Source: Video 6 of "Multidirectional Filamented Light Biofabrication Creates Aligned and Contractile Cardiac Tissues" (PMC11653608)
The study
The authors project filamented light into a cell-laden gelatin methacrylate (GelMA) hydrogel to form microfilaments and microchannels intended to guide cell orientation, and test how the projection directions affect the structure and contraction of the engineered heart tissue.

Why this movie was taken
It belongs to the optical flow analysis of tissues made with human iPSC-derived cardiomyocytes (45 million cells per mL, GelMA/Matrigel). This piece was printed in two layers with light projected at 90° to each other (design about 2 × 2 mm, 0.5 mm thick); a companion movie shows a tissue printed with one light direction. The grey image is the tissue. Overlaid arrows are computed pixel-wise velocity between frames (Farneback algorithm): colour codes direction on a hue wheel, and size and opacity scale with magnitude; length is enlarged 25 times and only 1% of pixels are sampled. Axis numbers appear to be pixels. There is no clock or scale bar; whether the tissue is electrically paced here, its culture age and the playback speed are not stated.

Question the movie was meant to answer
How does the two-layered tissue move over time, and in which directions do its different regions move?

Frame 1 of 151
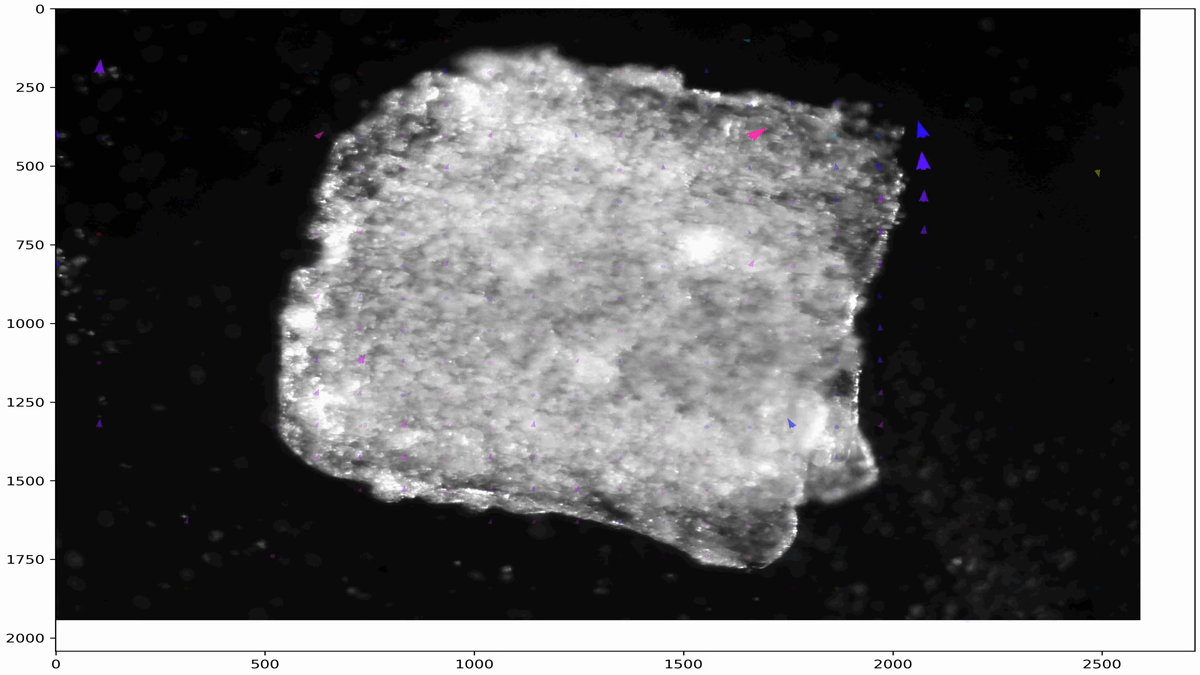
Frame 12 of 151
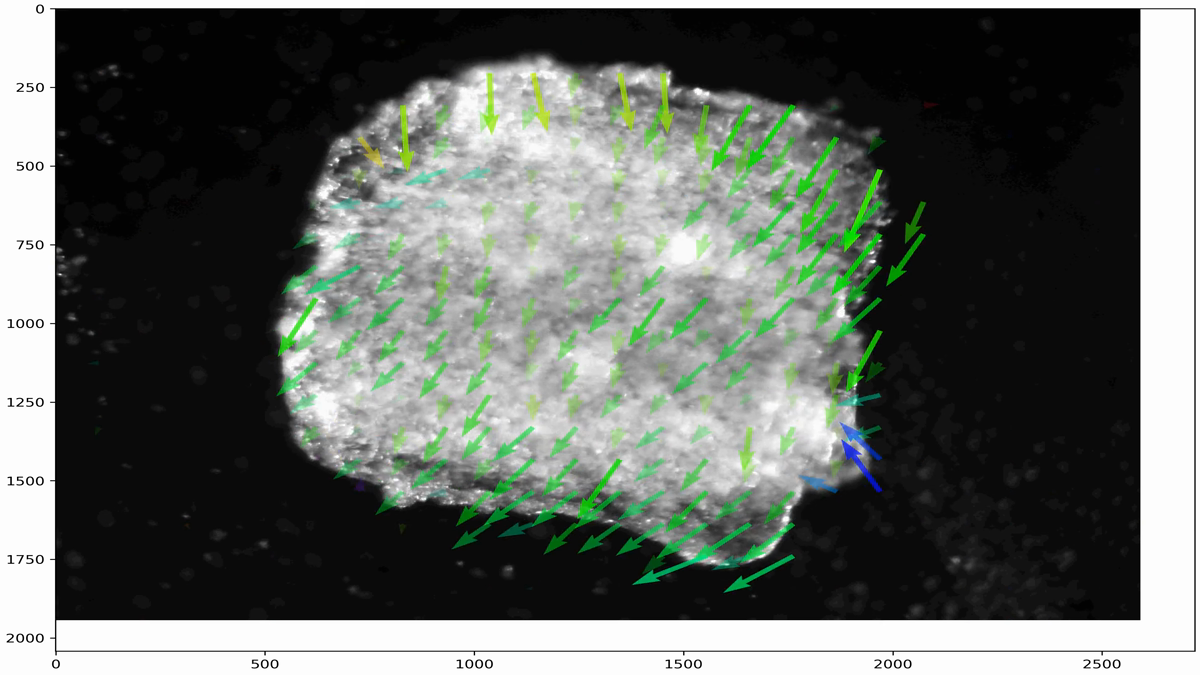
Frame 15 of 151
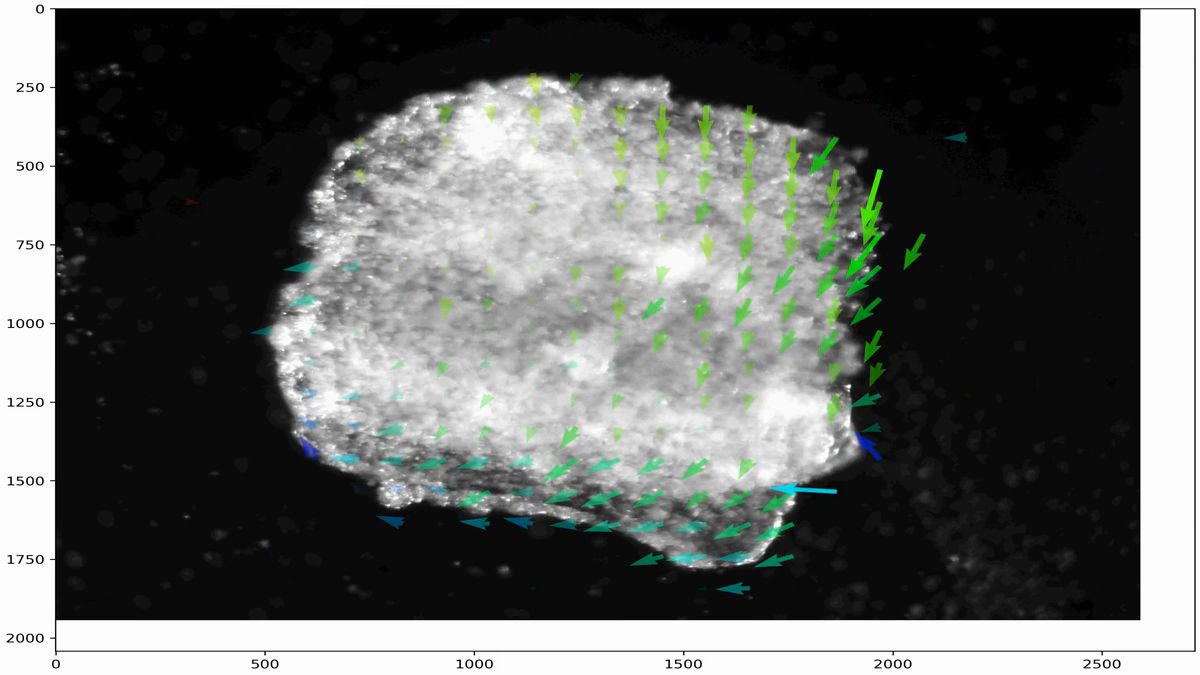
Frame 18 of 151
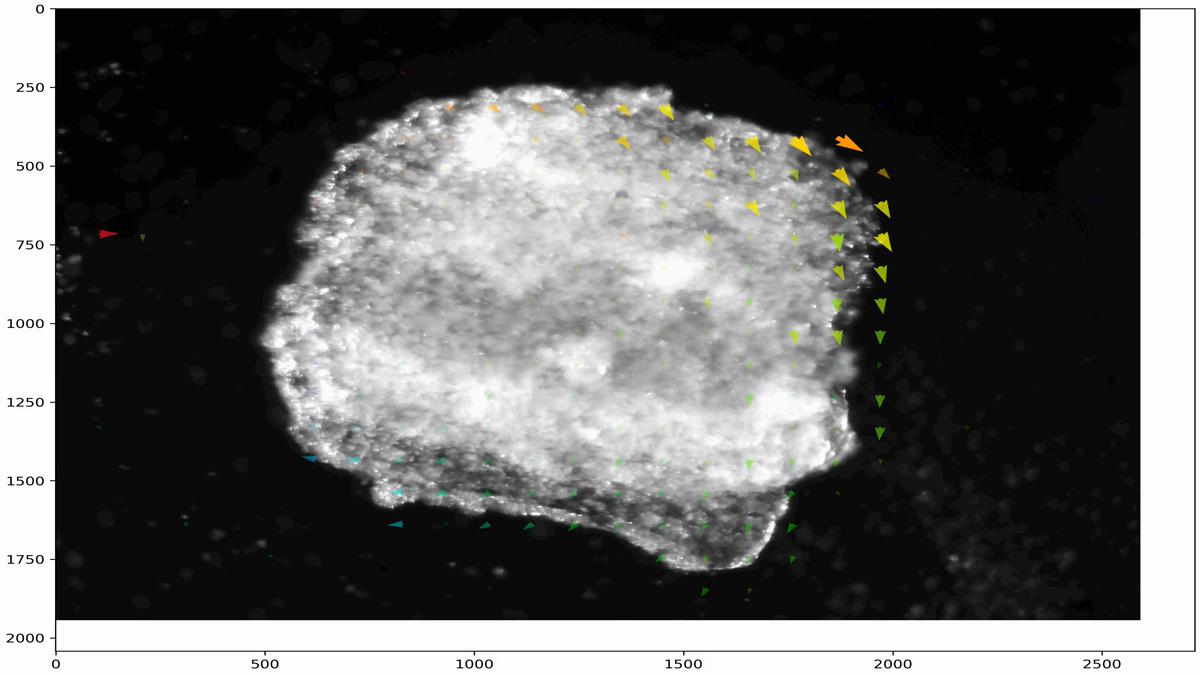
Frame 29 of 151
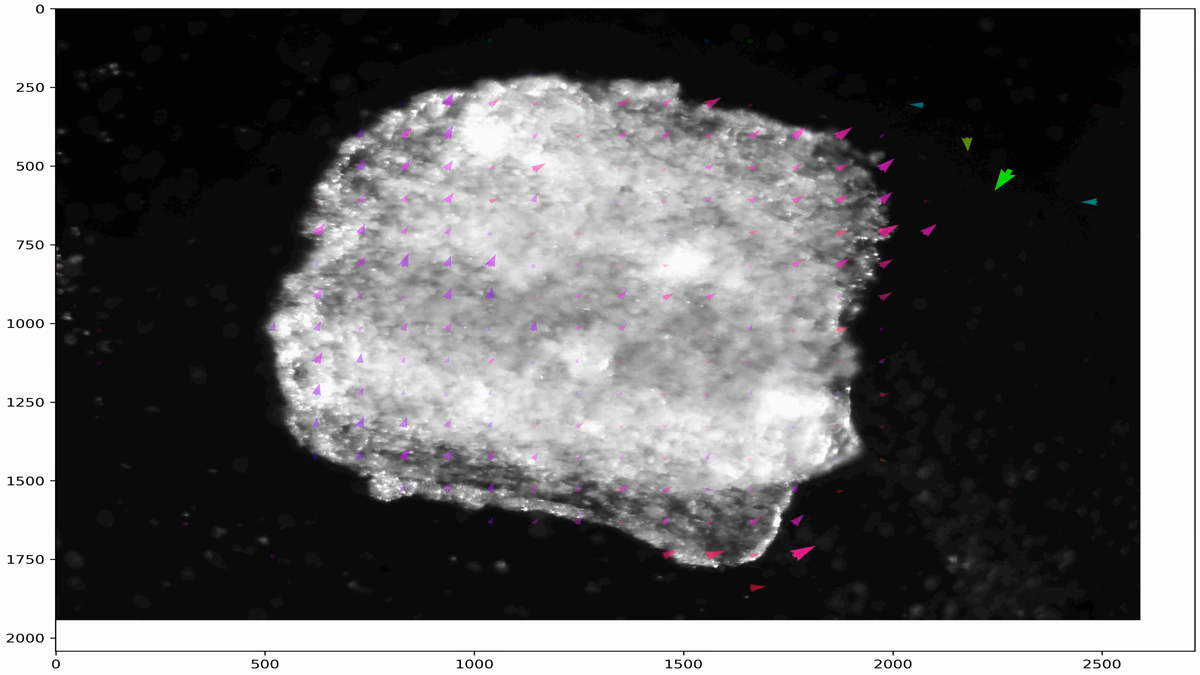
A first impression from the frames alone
The slab takes a net step with every beat and does not return to its starting place. Seen: the resting shape is regained, but nodules and margins sit higher after each beat (frames 1, 77, 151), by about 3% of slab length per beat. The step is made mostly in the recoil, because the upper margin advances further than it was pulled in while the flap tip also rises. Very little is added in diastole. Known: moving in one direction on a surface needs asymmetric grip, or a stroke that differs between outward and return paths; inertia or a background flow would also serve. Inference: slow creep followed by fast recoil, plus tilt that changes contact with the dish, could make the tissue a crude crawler or pump. Two steps alone do not prove a mechanism, and an external flow pushing a piece unloaded during the beat is not excluded.

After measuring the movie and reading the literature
Heart tissue shifts one way with each beat
One loose square of lab-grown human heart tissue shifted about 40 to 65 micrometres in the same direction in nine of nine measured beats, but loose debris in the dish drifted the same way even between beats, so whether the tissue crawls or is carried is undecided.

The tests that would settle the cause, such as turning the dish or stopping the beat, cannot be made on these films. What follows is one tissue.

A free slab of beating human heart tissue ends each beat further along than it began. In Video S6, eight of eight landmarks lie 13-15 px higher after the first beat and 25-29 px higher after the second, while fixed debris stays within 0.2 px. Resting area is regained. Video S4 is the same piece and includes those beats. In nine of nine measured intervals the slab steps the same way, by 2.4-3.8% of its length. Using the scale bar of Figure 1D, which shows this tissue, that is about 40-65 um each and 0.5 mm in all. So the first reader's observation holds.

One part needs correcting. The step is not made by recoil alone: the centroid moves 15 px back in contraction, 9-10 px forward in the contracted plateau and 16-19 px in recoil. The lower-left margin behaves like an anchor that advances and then holds, but the flap, also at the rear, does not.

Against crawling stands the debris. Before ten of ten beats, when the tissue is quiet, moving specks go mainly its way: 52-101 up against 5-16 down, with most still. On the far left the drift levels off at a non-zero rate and precedes the first recorded beat. Its distance per cycle, 12-14 px, follows the slab's step closely (r = 0.93, n = 8). This fits a common push, but also tissue dragging fluid along.

Against carriage stands speed. The slab makes 14-22 px, nearly all during the beat, when late-diastole drift would give about 4 px. Specks elsewhere do not rise at beat onset, and debris just behind the slab moves with the beats only.

The one-direction piece keeps its height within 0.3 px over 24 intervals and creeps up to 1.7 px sideways, in the direction its own slowly drifting specks take. It differs in too many ways to credit the two-layer design. A calcium film of a twisting tissue shows no travel.

The paper plots directions and reports twisting, not travel. A clawed heart-cell crawler is known; only the footless slab is left as new. My reading: slip along a standing bias during beats, probably with some own stroke, 50%; crawling alone 22%; carriage alone 22%. For others, the lesson is that velocity arrows in this film mix contraction with whole-body travel.

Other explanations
1. Self-propulsion by asymmetric grip or stroke, specks dragged along. About 22%. For: 9 of 9 beat-locked steps; lower-left margin advances in contraction and holds in recoil (2 of 2 beats); far-left specks surge at onset and recoil; step and drift correlate. Against: the other rear landmark, the flap, does not show the anchor pattern; drift persists at a steady rate in late diastole. A slow mean flow kept up by repeated beating could explain that and is not excluded.
2. Purely passive transport by flow or slope, unsticking with each beat. About 22%. For: same direction, similar distance per cycle, S3 contrast. Against: visible specks are several times too slow in late diastole; flow higher up is unknown.
3. Other mixed or unlisted causes, such as a tether or meniscus: about 4%, not tested.
4. Stage, camera, splice or focus artefact: under 2%. Fixed specks and axis within 0.2 px; fixed pattern is uncorrelated between S3 and S4 (0.03-0.12), so it is not dirt in the optics; rest NCC 0.94-1.0.

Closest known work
PMC12021124 (opened, passages): review describing Sun et al.'s cardiomyocyte-driven caterpillar robot on GelMA with tilted claws giving anisotropic friction, and Guix et al.'s skeletal muscle biobot. Same: rhythmic heart-cell contraction turned into net travel. Different: built-in claws there; here a plain printed slab, with cause unproven. What is left as new is only that this unanchored, footless slab was displaced with every beat. The original Sun paper was not opened.
PMC11653608 (source, opened): same tissue, travel not reported.
PMC9243582 (not opened, abstract): inchworm robot with deformation-controlled friction, not living.
PMC7560679 (not opened, abstract): hydrogel moving by shape change and friction modulation.
PMC6895104 (not opened, abstract): adaptive-reference image correlation for moving beating samples.
Eight searches gave no report of a plain cardiac slab stepping per beat; several returned mostly unrelated papers, so absence is weak evidence.

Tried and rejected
Stage drift: rejected by fixed specks and axis. Fixed marks as optical dirt: rejected. "All debris is still" and "all debris drifts": both rejected, there are two sets. S6 as an independent repeat: rejected. A clean rear anchor: not supported, since lower-left and flap disagree. Crediting the bilayer design: rejected as untestable with one tissue of each kind that differ in size, beat size and drift. S4 long templates failed after about frame 430 and were replaced by beat-to-beat matching. Ninth-cycle far-left match dropped (NCC 0.34, at search limit). First S3 rest run stopped on memory, rerun in a check. S8 is a weak control: whole pixels, NCC 0.5-0.8, identity with this piece not stated.

